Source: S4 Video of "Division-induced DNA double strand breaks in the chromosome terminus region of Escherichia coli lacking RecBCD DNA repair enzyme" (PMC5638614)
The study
The authors use sequencing and live microscopy of growing bacteria to follow the chromosome terminus in cells with or without the DNA repair enzyme RecBCD, and test whether processes that act in the terminus, such as replication termination and chromosome dimer resolution, affect it.

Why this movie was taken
It shows a dif single mutant (RecBCD present). dif is the site where XerC/XerD resolve chromosome dimers. Cells constitutively make yGFP-ParB, which binds a parS site (ydeV::parS) inserted about 10 kb from the dif position; each green focus reports a copy of this locus. The magenta is probably the reconstructed bright-field image (not stated). Single panel; cells grow on an M9 glucose agarose pad at 30°C, one image every 10 min. The printed number is the frame number (1 to 40), not a clock. Scale bar 2 µm. Arrows or stars, if present, were added by the authors.

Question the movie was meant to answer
In cells without dif, how do the terminus foci behave as cells grow and divide, and what is the timing of division?

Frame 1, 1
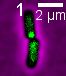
The system is a pair of sister *E. coli* cells at the end of division, and the question is whether each inherits an intact chromosome terminus. Replication forks from the single origin meet in the terminus, which normally stays near midcell until late in the cycle, when FtsK, anchored at the septum, pumps DNA so that the two dif sites align. If recombination has fused the sister chromosomes into a dimer, XerC/XerD cut and rejoin at dif to separate them. These cells lack dif, so a dimer cannot be resolved this way and its terminus can be trapped in the closing septum; RecBCD is still present to process broken DNA ends. yGFP-ParB loads around parS, so a focus reports a nearby terminus copy.

Here the sisters meet at a deep, kinked constriction, so division is complete or nearly so. The upper cell holds one compact focus beside the new pole, where a terminus normally lies just after division. The lower cell shows only diffuse yGFP-ParB, more intense than its sister's background, as expected if ParB has no parS to gather on. It may have lost or never received the locus, although a focus outside the focal plane cannot be excluded from one frame. Whether it forms a focus later will help decide.

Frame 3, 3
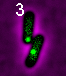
Both sisters carry a terminus copy, so the lower cell did not lose the locus as my first note suggested. A yGFP-ParB focus appeared at that cell's flank within one frame and now sits near midcell. A cell cannot regain a lost parS, so the copy was probably out of focus, or ParB was briefly not clustered on it. The cell's diffuse signal has also fallen, which fits ParB gathering on parS, though exposure or bleaching could contribute.

Division is now clearly complete: the sisters have rounded their new poles and slid alongside each other, with elongation pushing them past one another. Each has grown only modestly in about 20 minutes. The termini differ in position, with the upper cell's still at the new pole while its sister's lies at midcell, where the terminus normally moves before replication finishes. With one focus per cell, I see no sign here that this division broke or lost the locus, so any dimer problem would have to arise in another division.

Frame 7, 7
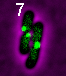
The upper cell has duplicated and separated its terminus and is now dividing, while its sister still shows one terminus focus. The upper cell's focus moved from the new pole to midcell within one frame. In other work, MatP ties the terminus to the division machinery there. One frame later it resolved into two foci, so ydeV had been replicated and the copies had come apart. The pair stayed close and switched relative positions, so they were still mobile. About 20 minutes after resolving, they lie on either side of a deep, kinked constriction, one per daughter. This fits chromosomes that segregated as monomers, with no dimer needing dif.

The sister has elongated at least as much but keeps a single midcell focus, about half as large again as in the last few frames. It probably holds two replicated copies too close to resolve, though late replication is possible. Prolonged cohesion is normal before septation, so a dimer is only one possibility. How this focus is partitioned at division will be informative.

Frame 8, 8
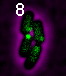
The second sister now divides, about one frame behind the first. Its envelope goes from no clear constriction to a deep, kinked one within 10 minutes, so the lack of dif has not visibly delayed septation here. Its large midcell focus is gone. One daughter has a weak focus beside the new pole, and the other has a hazy patch of yGFP-ParB with no compact focus. This fits my guess that the focus held two copies that have now separated, but it does not prove that each daughter received one.

In the earlier dividing pair, the lower daughter keeps a bright focus at its new pole, while the upper daughter's focus has faded to a faint patch near the septum. Terminus breakage or degradation could remove parS and release ParB. However, a focus missing at the first division soon reappeared, so defocus or temporary ParB dispersal is at least as likely. A focus returning in these daughters would rule out loss.

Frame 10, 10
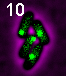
All four granddaughters hold the terminus locus, so neither of these two divisions cost a cell its ydeV region. The faded daughter of the first pair regained a compact yGFP-ParB focus beside its new pole within one frame. The hazy patch in the lower daughter of the second pair tightened over two frames into a focus near midcell. Cells cannot remake a lost parS, so the breakage or degradation I raised at clock 8 is ruled out for this locus; defocus or temporary ParB dispersal explains the fading. The second pair's single large focus must also have held two replicated copies, since both daughters now have one.

Both divisions look complete, with new poles rounding and sisters pivoting apart. In the later-dividing pair, both termini are already at midcell, the upper one having left its new pole within a frame. The earlier pair's termini remain near the new poles. Recentring therefore does not simply follow time since division; it may depend on how far chromosome replication and reorganisation have progressed.

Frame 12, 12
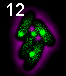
The four cells are in the growth phase between divisions, each keeping a single terminus focus and none showing a constriction. The right-hand cell has elongated most clearly, and the lower-left cell has pushed its new pole up between its neighbours. With no change in focus number over 20 minutes, there is no sign of DNA loss after these divisions, which supports the earlier view that the fading was temporary. One focus may still hide two closely paired copies.

The termini remain arranged by family. In the later-dividing pair they stay near midcell; the right-hand cell's terminus strayed to its flank and returned, so it is confined but mobile. In the earlier pair they still sit at the new poles, about 50 minutes after deep constriction, whereas their mother's terminus had reached midcell about 30 minutes into the movie. Recentring probably awaits further replication and reorganisation of the chromosome, so timing varies between cells. Polar residence is normal and does not by itself indicate a dimer.

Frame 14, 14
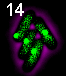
The lower-left cell has now moved its terminus from the new pole to midcell, probably as its chromosome is replicated and reorganised before division. Its yGFP-ParB focus stayed polar at first, then reached midcell within one 10-minute interval, matching the abrupt jump seen in its mother. Other work suggests that MatP then holds the terminus near the division machinery, but MatP is not visible here. Its sister's terminus remains near the new pole, so even sisters born together recentre at different times.

The other two cells keep their termini near midcell. All four still show one focus and no clear constriction, so there is neither resolved segregation nor sign of locus loss. The brighter foci cannot be read as duplication, because diffuse yGFP-ParB also brightened in every cell.

Elongation continues, so growth is not arrested. The earlier pair is about 70 minutes past deep constriction, against about 60 for its mother; ordinary variability could explain this.

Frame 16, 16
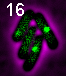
The four cells are still in their pre-division phase, and their terminus foci are coming and going without evidence that the DNA is. The lowest cell lost its compact yGFP-ParB focus, leaving brighter diffuse protein, then regained one near midcell 10 minutes later. Since parS cannot be rebuilt, that cell kept its terminus throughout. The focus then vanished in the lower-left cell and faded to a haze near the new pole in its sister. Neither has recovered yet, so their loci are unconfirmed, but the same kind of fading has been reversed before.

A replication fork passing parS could briefly strip off ParB, and these cells are at about the right stage, but that is a guess; defocus is an equally good explanation. The right-hand cell keeps its midcell focus.

Growth is modest, and no cell shows a clear constriction. The earlier pair is now about 90 minutes past deep constriction, longer than its mother's roughly 60, so division is later this cycle. Four cells cannot show whether missing dif is responsible.

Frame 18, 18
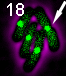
The right-hand cell has begun to divide while its terminus still appears as a single yGFP-ParB focus at the division site. Its straight envelope became slightly bent and then clearly indented on the outer side over about 20 minutes, at the place the authors mark with an arrow. The FtsZ-driven septal machinery is probably closing around midcell, roughly 100 minutes after this cell's own birth constriction was deep. The focus may hold two replicated copies still held together, which FtsK would normally help part as the septum closes. An unresolved dimer could look the same, but this cell's mother also kept one midcell focus until septation and then gave both daughters a copy. The fate of this focus will tell more than its position.

The two cells with unconfirmed loci have both regained compact foci, so neither lost its terminus. The lower-left cell's focus returned near midcell. Its upper sister's reformed near the new pole, then shifted to midcell within 10 minutes, so all four termini are now central.

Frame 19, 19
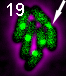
The two sisters of the later-dividing pair are now dividing almost together, but their termini are behaving differently. The lowest cell has separated its ydeV copies and kinked at midcell within 10 minutes, leaving one yGFP-ParB focus on each side of the new constriction. Its locus had therefore been replicated, and its large single focus at clock 18 probably held both copies. Such clean separation argues against a dimer, so this division should not need dif.

In the right-hand cell, the septum has closed further and the cell bends sharply there. Its single focus is now smaller, slightly drawn out, and on or just above the division site. The lower half has no compact focus. Two unseparated copies, late segregation, or a dimer caught at the septum could all explain this; the smaller focus alone does not show breakage. Whether the lower daughter gains a focus is the key test.

The earlier pair still keeps single central foci without clear constriction.

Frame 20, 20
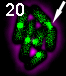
The two sisters of the later pair have now diverged: the lowest cell has finished partitioning its terminus, while the right-hand cell still has its terminus at the division site. In the lowest cell, the daughters have pivoted apart at the former kink, and each keeps a compact yGFP-ParB focus near its new pole. Cytokinesis is therefore probably complete only one or two frames after the ydeV copies separated, as expected for monomeric chromosomes that do not need dif.

In the right-hand cell, the focus has lengthened along the cell axis and now straddles the constriction, with no separate focus in the lower half. It probably contains two copies starting to part, perhaps pulled by FtsK. Ordinary late segregation would look like this, but so would a dimer that cannot be resolved without dif. The constriction has deepened little, so division here is lagging its sister's.

The earlier pair keeps single foci and shows no clear constriction.

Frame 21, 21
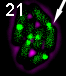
The lower-left cell has now separated its replicated termini, while the right-hand cell still cannot or does not. The lower-left cell's single midcell yGFP-ParB focus resolved within 10 minutes into two along its length, so the ydeV copies are no longer held together. Small gaps flank the cell between them, hinting at an early constriction, although packing against neighbours could make them too. Its mother divided about 20 minutes after the same step. Its upper sister still has one large focus, probably with unresolved copies.

In the right-hand cell, the focus stays at the constriction and is slightly two-lobed, with the smaller lobe below. The copies may be starting to part, but the lower half still has no separate focus. After about 30 minutes of visible constriction, this hold-up makes a dimer more plausible, though ordinary cohesion remains possible.

The lowest cell's daughters keep their foci: the lower one's lies closer to its new pole, and the upper one's has moved toward the interior.

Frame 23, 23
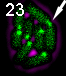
Three of the four cells in this generation have now separated their termini, leaving the right-hand cell as the one held up. In the left-hand cell of the earlier pair, the large focus resolved within the last 10 minutes into two unequal yGFP-ParB foci, so it did hide two ydeV copies. A shallow indentation beside them suggests septation is starting. Its lower sister now has clear gaps on both flanks between its parted foci, confirming a constriction about 20 minutes after they resolved, as in its mother.

In the right-hand cell, the terminus has been drawn into a thin streak along the cell axis at the constriction, and neither half has gained a separate focus. The septum has been visibly closing for about 50 minutes, whereas its sister finished within about 20. A stretched locus held this long makes an unresolved dimer, with FtsK or the separating chromosomes pulling on it, the leading explanation, though unproven. The streak is dimmer, but other foci dimmed too, so breakage cannot be inferred.

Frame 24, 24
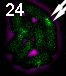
The right-hand cell has now begun to part its terminus. The streak at the septum has resolved within 10 minutes into two close yGFP-ParB foci along the cell axis, apparently flanking the constriction. The authors mark each one. The cell therefore holds two replicated ydeV copies, and neither had been lost during the long hold-up. This weakens the dimer explanation I favoured at clock 23, because late separation of monomers would look the same. It does not exclude a dimer: FtsK could draw both copies to the septum while their chromosomes stay joined, with no dif to release them. Whether the foci move into the two halves will help decide.

In the left-hand cell, the shallow indentation has become a deep, kinked notch between its two foci, so division follows terminus separation quickly.

Foci in the other cells have faded to haze. Diffuse signal fell too, so defocus or lower exposure is likelier than widespread locus loss.

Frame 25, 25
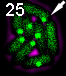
The right-hand cell has now parted into two daughters, and only the upper one shows a terminus. Within 10 minutes the close pair at its septum gave way to a single bright yGFP-ParB focus beside the upper daughter's new pole. The lower daughter has only diffuse, relatively strong signal, as expected if ParB has no parS to gather on. After roughly 70 minutes of visible constriction, this revives the dimer explanation I weakened at clock 24: without dif, septum closure or FtsK pulling may have broken the joined termini, letting RecBCD degrade one ydeV copy. Alternatively, both copies may have ended up in the upper daughter, or the lower focus may be temporarily dispersed or out of focus, as happened before. Whether it returns is decisive.

The other six cells each show a compact focus again, so their haze at clock 24 was not locus loss. Both cells of the earlier pair now have a focus in each half.

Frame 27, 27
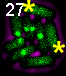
The right-hand cell's two daughters now both lack a visible terminus. The upper daughter's focus was gone one frame after the pair parted, and neither daughter has a compact focus at clock 27; the authors star both. The lower daughter has shown only diffuse yGFP-ParB for three frames, so loss of ydeV is becoming likelier. I would guess that an unresolved dimer was broken as the septum closed, giving each daughter a broken end near dif. RecBCD could then degrade through nearby parS, slightly later in the upper daughter. Temporary ParB dispersal remains possible, particularly there.

The unstarred lowest cell has also lost its focus, but its mother partitioned two copies promptly, so a passing fade is more likely.

The earlier pair's four daughters keep foci. The lower-left cell's lower daughter has moved its focus away from the new pole, while its sister shows two close spots. Replication so soon after division seems unlikely; a transiently split ParB cluster is possible.

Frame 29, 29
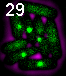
The two starred daughters remain without a visible terminus while the lowest cell has regained its own, so loss of ydeV looks more likely in the starred pair alone. Their yGFP-ParB has stayed diffuse for about four and five consecutive frames, longer than the fades noted earlier that reversed. Breakage of an unresolved dimer, followed by degradation through parS, remains the leading inference; defocus in both sisters for so long is less likely. In the lowest cell, a compact focus returned near midcell within 10 minutes, which confirms that its fade was temporary.

The lowest cell's sister, which lies beside the right-hand starred cell, is probably parting its terminus, the first of its generation to do so. Its midcell focus lengthened along the cell, and 10 minutes later it became a compact focus on one side of the flank gaps and a hazy patch on the other, about 90 minutes after its birth.

The earlier pair's daughters are reorganising normally. The left-hand cell's upper daughter moved its focus from the new pole to the interior, and its lower daughter has a faint central patch. The two close spots in the cell between them and the centre became one compact focus, from either a transiently split ParB cluster or two copies moving back together.

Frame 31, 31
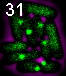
Two cells that kept their terminus are now passing it on, while the starred pair still shows none. In the lowest cell, one large midcell yGFP-ParB focus persisted for another frame, then resolved within 10 minutes into two, one on each side of a new notch. It therefore held two replicated ydeV copies, which parted as septation began, about 110 minutes after this cell's own birth. Such prompt separation suggests monomeric chromosomes that do not need dif. The long cell beside the right-hand starred cell, probably its sister, also has a focus in each half, with gaps on both flanks between them. Its upper haze has tightened into a focus, so it is probably dividing too.

The starred daughters have stayed diffuse for about six and seven frames, strengthening the case for ydeV loss, though not its mechanism. Neither is visibly constricting; at about 60 minutes old, this is not yet a delay.

The left-hand cell's lower daughter has lost its faint patch, so its locus is unconfirmed; earlier fades reversed.

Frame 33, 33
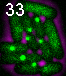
The cells that kept a terminus go on segregating it, while the starred pair still forms no focus. The central cell's large midcell yGFP-ParB focus resolved into two close foci, which then moved apart along the cell within another 10 minutes. Gaps now appear on both flanks between them, suggesting a septum is starting. Its large focus therefore held two ydeV copies, so the two spots I read as a split ParB cluster at clocks 27–29 may instead have been sister copies that briefly rejoined.

The left-hand cell's lower daughter regained a bright focus after at least two frames without one, so its locus was never lost. Its sister's focus and that of the lowest cell's right daughter have become haze, probably another temporary fade.

The starred daughters have stayed diffuse for about eight and nine frames, which makes lasting ydeV loss the best reading. Diffuse signal rose in every cell, which is probably an imaging change, but the starred pair stays about 1.5 to 2 times brighter than its neighbours within the same frames. That is expected if their yGFP-ParB has no parS to gather on. Neither is visibly constricting about 80 minutes after parting, within the range of normal cells here.

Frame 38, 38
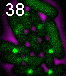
Cells that kept a terminus go on copying and sharing it out, while the starred pair still shows none. The cell just above the lowest pair resolved its large midcell yGFP-ParB focus into two within 10 minutes. Gaps now flank the cell between these fainter signals, so a septum is probably closing. The central cell's constriction has deepened, but its lower daughter's focus has faded to haze and is unconfirmed. The lowest pair again has a focus in each cell, so that earlier haze was temporary. Both daughters of the left-hand cell showed two close foci for about three frames; the lower one's then became one again and the upper one's faded to haze, as expected if sister copies separate briefly before lasting segregation.

The starred daughters have now lacked a focus for about 13 and 14 frames, far longer than any reversible fade. The bright focus beside the right-hand one most likely belongs to its neighbour. About 130 minutes after parting, neither visibly constricts. The right-hand one, whose two poles stay in view, has also lengthened by only about 10% at most. An SOS block to division alone would let a cell go on elongating, so its growth is probably failing too, perhaps because chromosome damage has spread.

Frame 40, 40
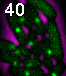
The colony ends with intact lineages still segregating their termini, while the starred daughters remain without a focus and undivided. In the cell just above the lowest pair, yGFP-ParB foci sit on either side of the paired gaps, as expected if each half receives ydeV. The cell above it resolved one bright focus into two weaker ones within 20 minutes, and a new flank gap hints at a septum. Foci are again visible in the central cell's lower daughter and in both halves of the long cell beside the right-hand starred one, so those fades were not loss.

The starred pair has shown only diffuse signal for about 15 and 16 frames, still at least 1.5 times brighter than in neighbours. At about 150 minutes after parting, neither clearly constricts, although most cells born around then are dividing or have divided. Division alone proves little, since the earlier pair took about as long, but those cells kept growing and the right-hand starred cell has barely lengthened since it was born. It therefore looks damaged rather than merely late.

The simplest reading is that without dif, most divisions here spare the terminus. In one, a probable dimer held it at the septum, then both daughters apparently lost it, presumably through breakage and degradation of the broken ends. RecBCD is the likely nuclease, but this movie shows neither step directly.

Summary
Replication ends in the terminus, whose sister copies must separate before the septum closes. If recombination joins the chromosomes into a dimer, XerC/XerD normally resolve it at dif, which these cells lack. yGFP-ParB foci at ydeV show which cells keep a nearby locus. The first two cells shared out their termini and divided at clocks 7–8 (about 60–70 min), and all four daughters showed a focus by clock 10. Foci usually moved from new pole to midcell, split, and parted as a septum formed. Three of these four cells repeated this at clocks 19–25. The fourth began constricting by clock 18, kept its terminus at the septum, stretched it by clock 23, and showed two close foci at clock 24. It parted by clock 25 (about 240 min). The lower daughter then had no focus, and the upper lost hers within one frame. Neither regained one by clock 40 (390 min). Their diffuse yGFP-ParB was about 1.5 to 2 times brighter than in neighbours from clock 31, and the lower daughter, whose poles stay in view, barely elongated. Other lineages kept growing and segregating their termini.

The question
The movie answers it partly. Most divisions share out the terminus without dif: foci split and the cell divides within about 10–30 minutes (clocks 5–7, 19–20, 21–25). One division differs: the terminus stays at the septum through about 70 minutes of visible constriction (18–25), then both daughters lack foci (26–40). Loss from both daughters fits a broken dimer; in recB cells only one daughter loses its focus (PMC5862497). Dimers form in about 15% of cells (PMC5862497), so one among these few divisions is unsurprising. Dimer, break and RecBCD activity are all unseen. Timing is less clear. That cell took about 170 minutes from birth against its sister's 110, but the earlier pair took about as long. Its daughters had not clearly divided 150 minutes later. One event gives no frequency.

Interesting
First, the daughters lost their foci at different times: one at parting, the other a frame later. Separate breaks degraded at different rates could explain this; I am only moderately confident, because foci also fade. In the companion movie of ftsKΔCTer recB cells, both daughters of a probable dimer division lost their foci within one frame, so RecBCD may not be essential for the loss. A second label farther from dif and faster imaging, with and without recB, would test it.

Second, constriction was visible for about 70 minutes in one cell but finished within about 20 in its sister. Trapped DNA may slow septum closure. The difference is clear, but the cause is a guess. FtsZ, FtsK and DNA labels would show whether stalls coincide with trapped DNA. A recA mutation should reduce dimers, which depend on recA (PMC5391129), but recA cells also lose terminus foci for other reasons (PMC5862497).

Third, a daughter without the locus nearly stopped growing. An SOS block to division would let it lengthen, so damage beyond the terminus is a better guess. An SOS reporter and a nucleoid label would separate these. By contrast, intact lineages often lost and regained foci (clocks 1–3, 15–18, 27–29) and kept growing; fork passage or defocus could explain those fades, and the simultaneous haze at clock 24 favours imaging.

